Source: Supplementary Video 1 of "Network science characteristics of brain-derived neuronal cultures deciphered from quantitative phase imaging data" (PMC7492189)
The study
The authors film living rodent neurons in culture without labels, use software to find cell bodies and trace neurites, turn the images into networks (cell bodies or cell clusters as nodes, neurites as links), and measure how network structure behaves over time.

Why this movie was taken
It appears to be an example of the raw imaging with neurite tracing. The text does not describe it individually. Grey is the spatial light interference microscopy (SLIM) signal, an optical phase measurement with no fluorescent marker; cell bodies are bright and rounded. Red lines are probably the software's neurite tracing, which can also pick up debris or rings. The sparse field suggests the low-density mouse cortical or other brain culture (65 cells per mm², imaging from three days in vitro) rather than the denser rat culture, but this is unsure. No treatment is mentioned. Single panel; printed clock 0 to 56 hr, about 116 distinct frames; no scale bar.

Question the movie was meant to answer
How do the cell bodies, their neurites and the links between them behave over time in culture?

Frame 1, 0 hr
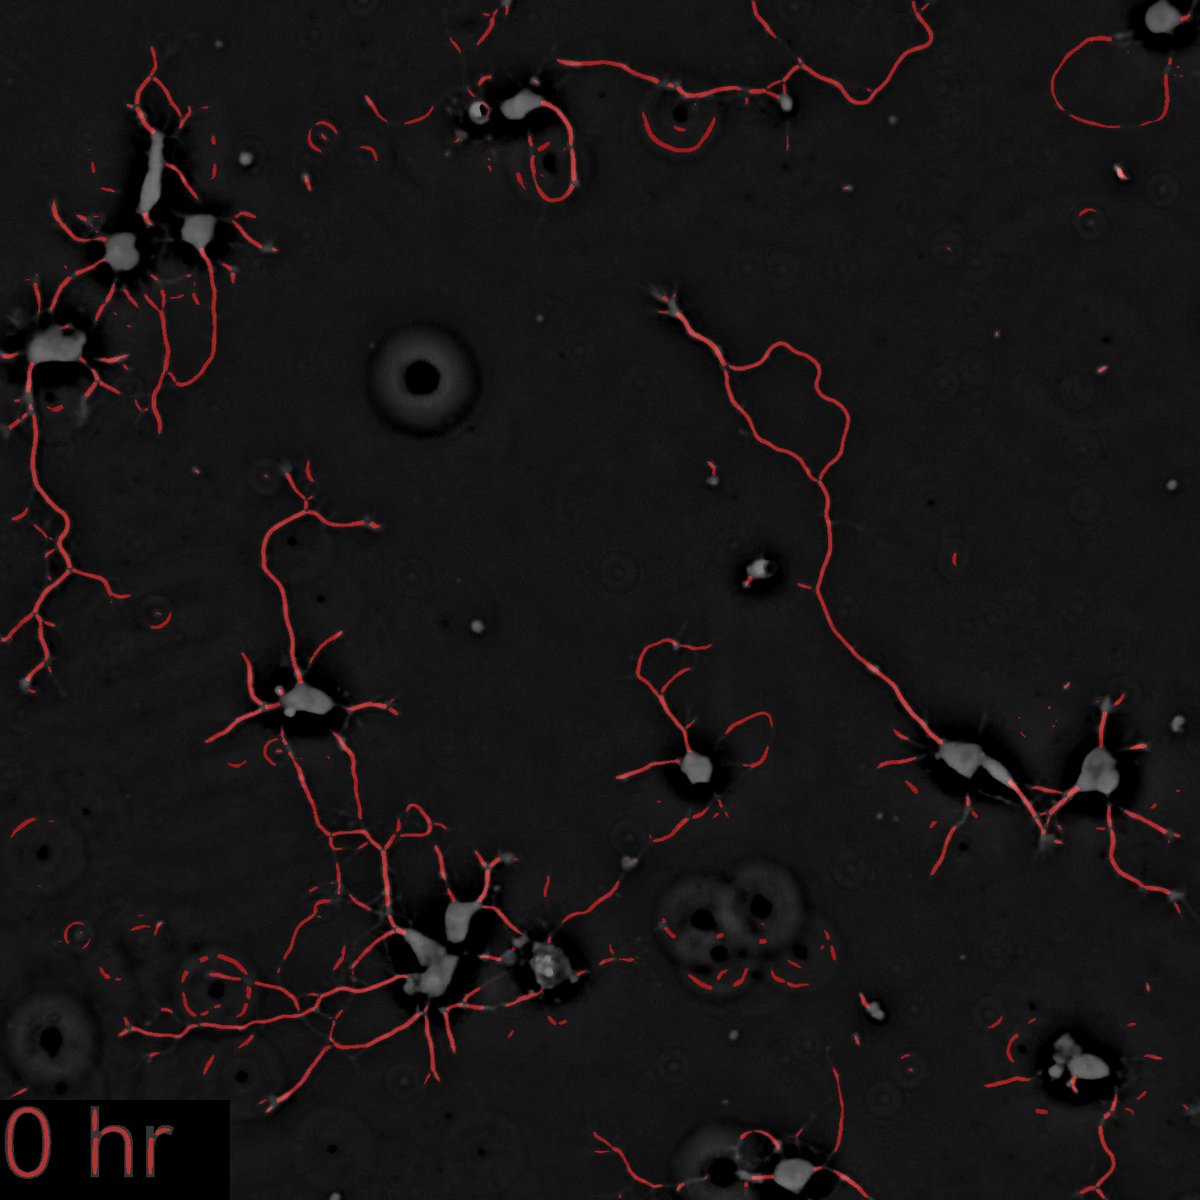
These are dissociated brain neurons rebuilding connections on a flat substrate, with contrast coming from optical path delay, so thick, protein-rich cell bodies stand out and thin neurites are faint beneath the software's tracing. In cultured neurons generally, growth cones at the neurite tips probe the substrate with actin-rich filopodia while microtubules advance behind them to consolidate the shaft; one neurite usually outgrows the rest and becomes the axon. Contacts can stabilise, and tension along them can draw cell bodies together. The experiment asks how this growth, retraction and clustering reshape the network over 56 hours.

At clock 0 the neurons are already well past attachment. Several have polarised: the paired cell bodies at right send out one very long, probably axonal process that ends in a splayed growth cone, while their other neurites stay short. Connectivity is local. A small cluster in the close-up radiates branched neurites, and two processes from the neuron above it converge on its arbor, probably making contact, though phase imaging cannot show synapses. Other neurons remain nearly isolated across open substrate. A lumpy, granular body beside the cluster may be a dying cell. Traced arcs around out-of-focus rings are not neurites, so link counts here need caution.

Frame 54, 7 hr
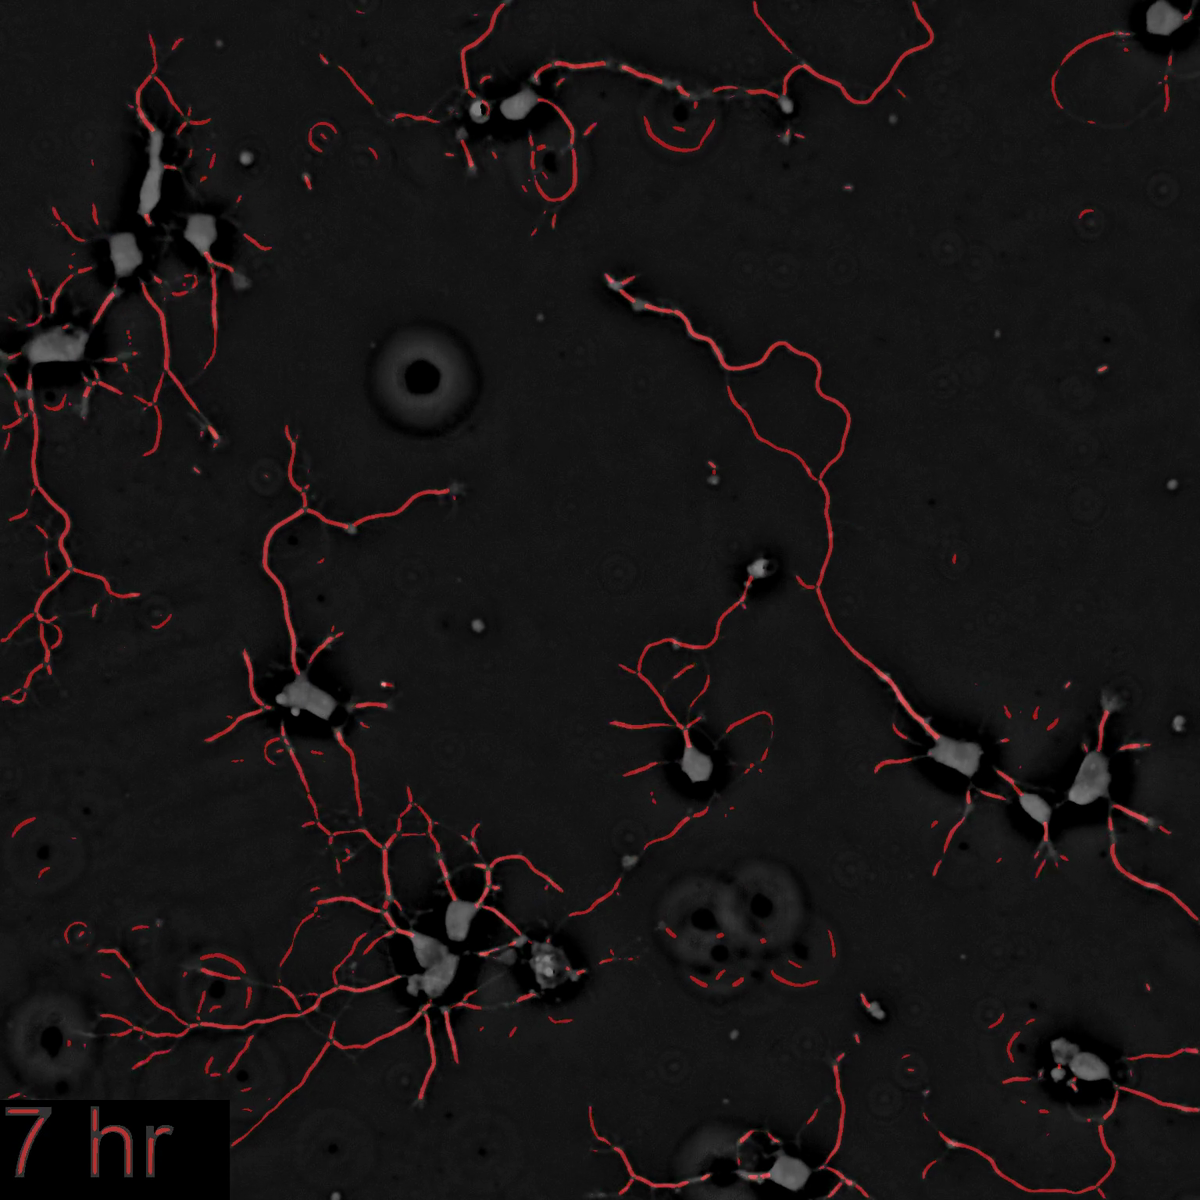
The neurons are mainly extending neurites while most cell bodies hold their places, so the wiring changes faster than the nodes. The branched neuron above the cluster grows one arm much further than its sister, and a swelling remains along that arm's shaft, perhaps where the growth cone paused. In the upper group, a new branch leaves an existing neurite and advances with a spread tip after about 4 hours. This uneven growth fits growth cones competing for microtubules and membrane, though neither is visible here.

The exception is the right-hand group. Within the first hour or so, one soma separates from its partner and moves about one soma diameter along its short, cone-tipped process, then only creeps. This resembles somal translocation in migrating young neurons. It also shows that the long axon belongs to the stationary partner, not to the pair. At about 5 hours the next neighbour loses a rounded lobe from its far side while its near side fills out toward the moved cell. A second soma sliding past its partner would explain this, though the overlapping outlines hide the boundary.

Late on, the isolated central neuron's neurite reaches a small bright body, possibly debris, so this traced link may not join two neurons. No new soma contact is evident yet.

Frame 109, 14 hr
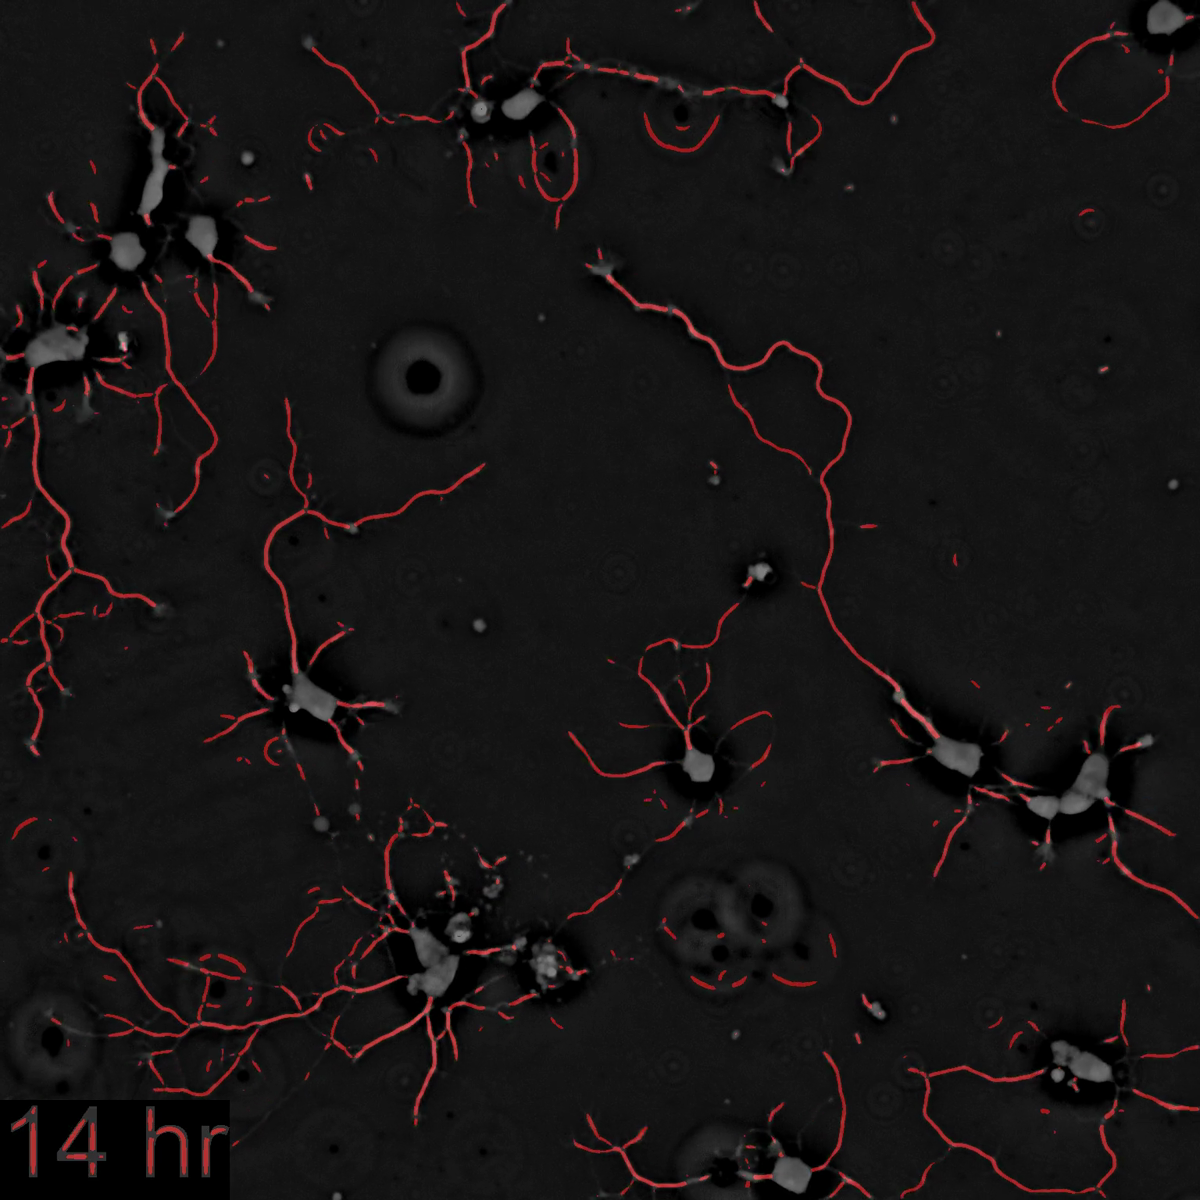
One neuron in the lower cluster dies, and local wiring goes with it. By about 8.5 hours its arbor buckles and curls while the soma is still smooth; by 9 hours the soma has a dense, granular base, and by about 10 the neurites break into beads as the soma rounds. By 12–13 hours it is a small, granular remnant. Shrinkage with beading fits apoptosis with cytoskeletal breakdown, though phase contrast cannot identify the pathway. Its neighbour survives and lengthens a branch on the far side, so the damage is selective.

By 10 hours the two processes reaching down from the neuron above are thin strands with swellings. Probably they are withdrawing after losing their foothold, but they may include degenerating neurites of the dead cell.

Elsewhere growth is fitful. The upper group's new branch curls aside by 8 hours, loses its cone and fades to a thin strand by 11, then regrows along nearly the same route and turns with a spread cone by 14. The isolated neuron extends a side neurite, and the long axon's tip gains little ground. On the right, the neighbour resolves into two bodies, separated by a cleft at about 11–12 hours, and the nearer one meets the translocated soma by about 12 and stays joined. This new soma-to-soma contact therefore probably involves two migrating cell bodies, perhaps drawn by neurite tension or adhesion.

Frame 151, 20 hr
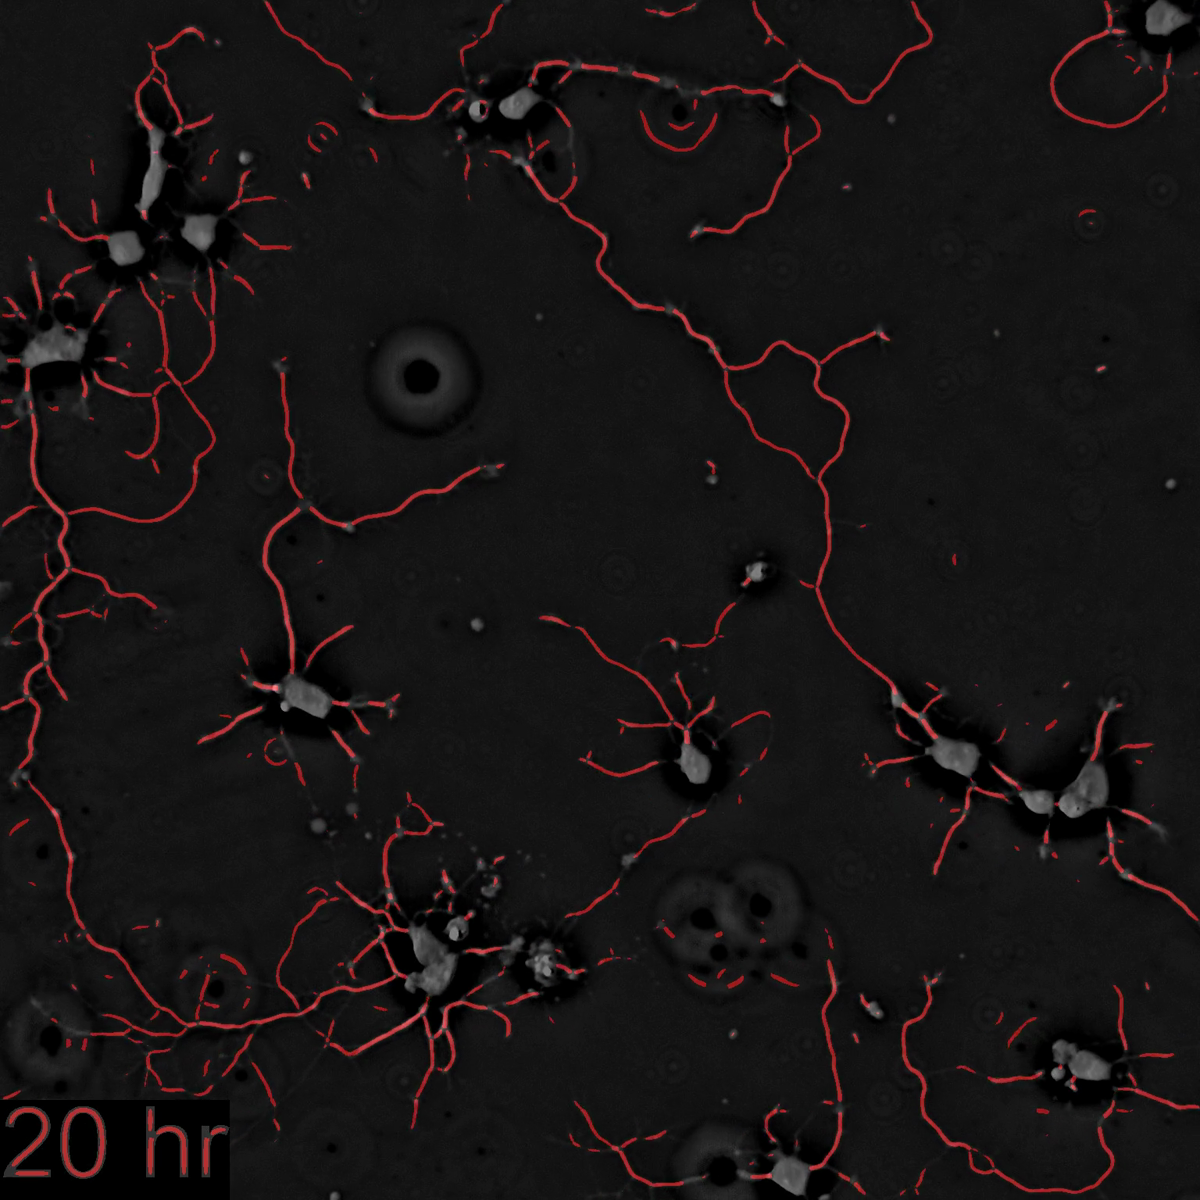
The network now shifts from local wiring to long-range links, because several growth cones cross open substrate and meet other neurites. By about 15 hours the upper-left group's new branch reaches the neighbouring cluster's descending neurite, and the contact still holds at 20 hours. The lower cluster's survivor supplies most of a second link: its branch climbs steadily toward that descending trunk, whose growth cone advances less, and the two tips meet by about 20 hours. The survivor thus gains a distant link after its neighbour's death.

The long axon resumes advance and reaches the top neuron's neurites by about 17–18 hours. A side branch has already started well behind its tip by about 16 hours and lengthens afterwards, so it was not triggered by this contact. Such branching probably reflects local actin and microtubule reorganisation. Lasting contact suggests adhesion, but synapses remain unproven.

Growth stays selective: the branched neuron's growth cones remain spread but gain little. The isolated neuron loses its continuous link toward the small bright body while extending a neurite elsewhere, which weakens that body's claim as a network partner. Most somata barely move, so elongation, not clustering, drives this rewiring.

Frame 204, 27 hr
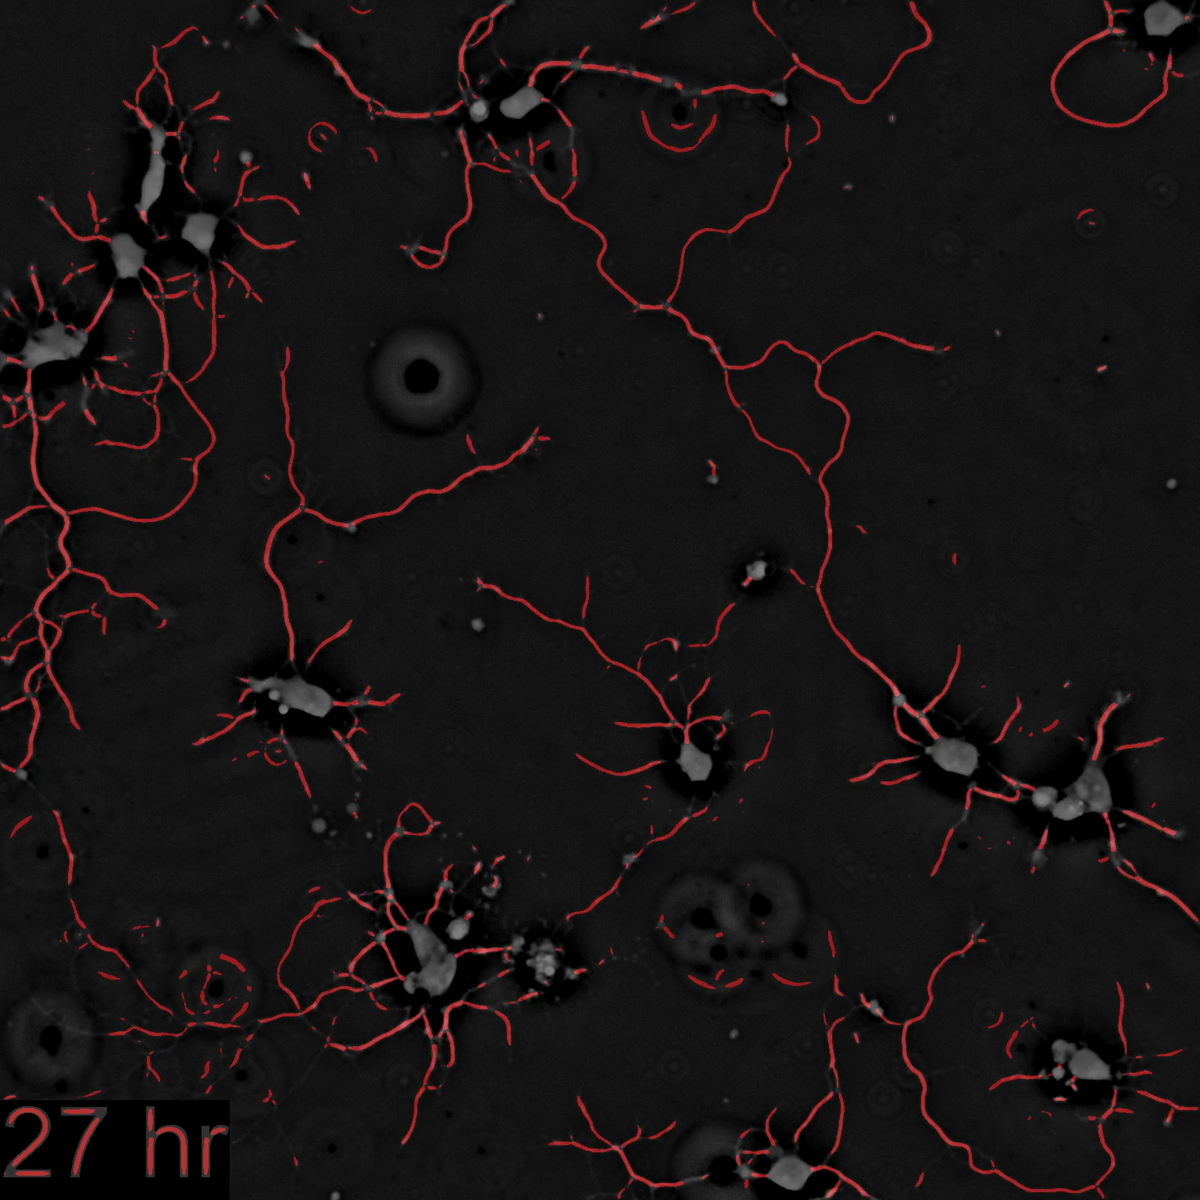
The neurons keep adding links by steering existing growth cones onto neighbouring neurites, while their somata largely hold position. By about 24 hours a branch from the top neuron bends down to meet the long axon, closing a loop, and the neuron sends out a second, cone-tipped neurite that advances and then curls. Its leftward growth cone also advances where a thin neurite already ran, probably using it as an adhesive track. By 27 hours, the bottom neuron's neurite and the curved process of its right-hand neighbour become traced together through a small body between them; whether it bridges living cells is unclear.

Growth remains unequal: the branched neuron's right arm advances while its upper arm gains almost nothing. The descending trunk sprouts side branches, but its main growth cone stays parked where it met the lower survivor's climbing branch. That branch thins below the junction and its trace breaks from about 22–23 hours, so the link may be weakening, though the tracing may simply be missing a fine neurite. The joined right-hand somata become more compact, consistent with adhesion or tension, but aggregation stays local.

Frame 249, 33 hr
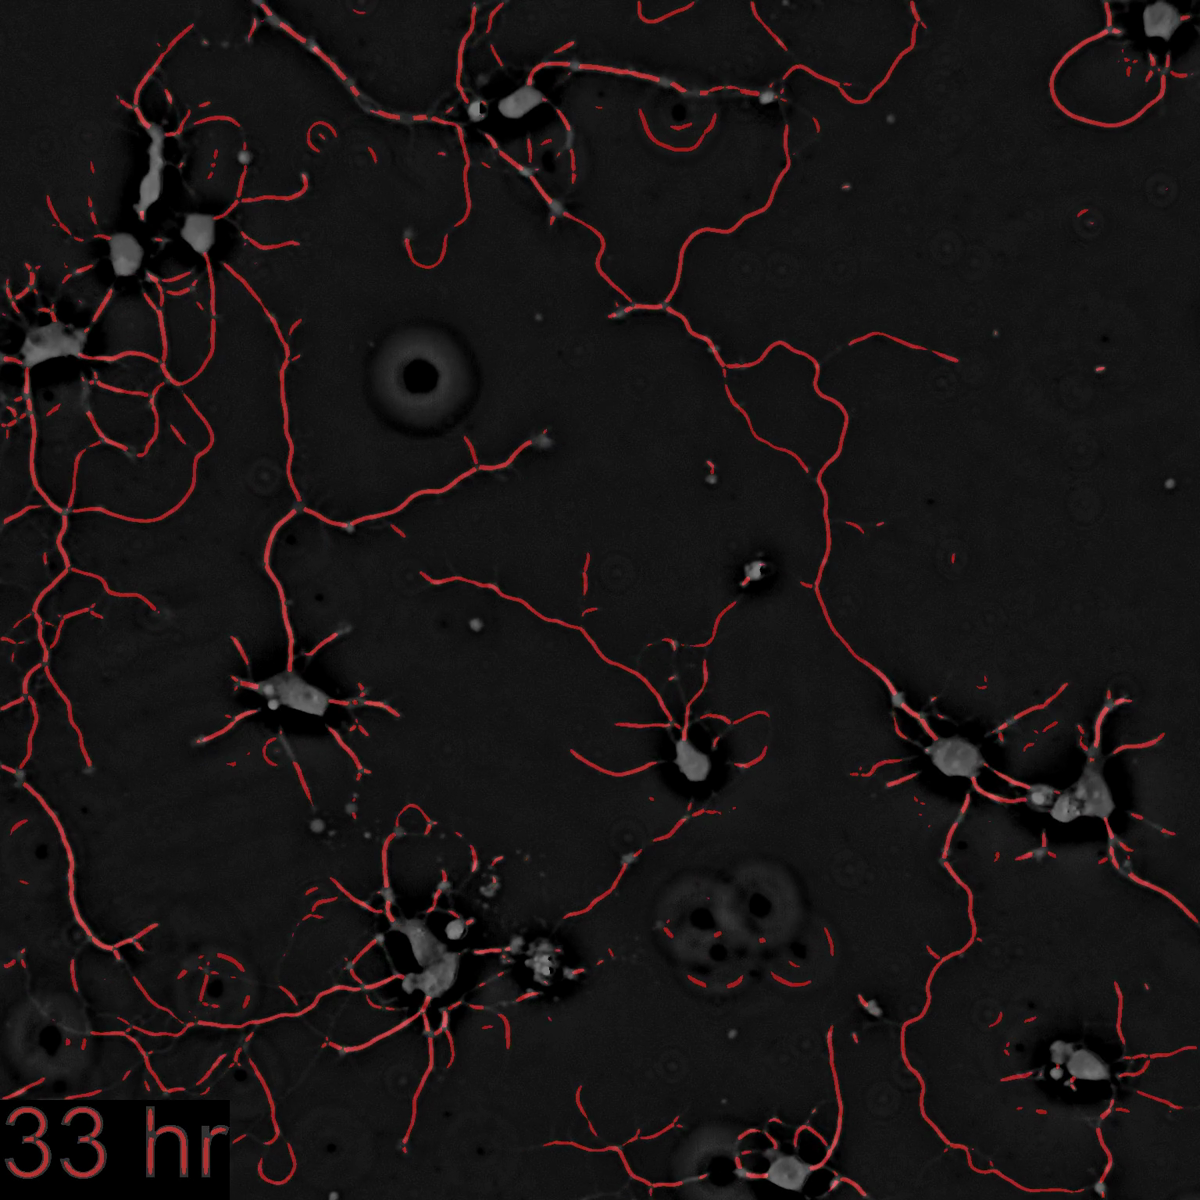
The network gains two more long links, and an existing thin one is overgrown. By 30 hours the curved process of the lower-right neuron has grown up to meet a descending neurite of the axon-bearing neuron. By 33 hours the upper-left group sends a neurite down to the branched neuron's nearly static upper arm, so that neuron is no longer isolated.

The trunk's parked growth cone moves again from about 29–30 hours. It runs down the lower survivor's thin branch at two to three soma diameters per hour, leaves a thicker shaft behind, and forks near the lower cluster by 33 hours. Because this branch belongs to another cell and grew in the opposite direction, the best reading is a growth cone using a partner's neurite as its track, probably by membrane adhesion. An actin-rich wave is less likely: in cultured hippocampal neurons waves run outward within a cell's own neurite at 2–3 μm/min (PMC5741660), several times faster than this if the somata are about 10 μm across. By 33 hours the top neuron also sends a spread, cone-tipped swelling out along the far end of the long axon.

Gain comes with loss, as the bottom neuron's link through the small body separates. Somata stay put; the dark gap in the lower survivor's soma may be a phase artefact.

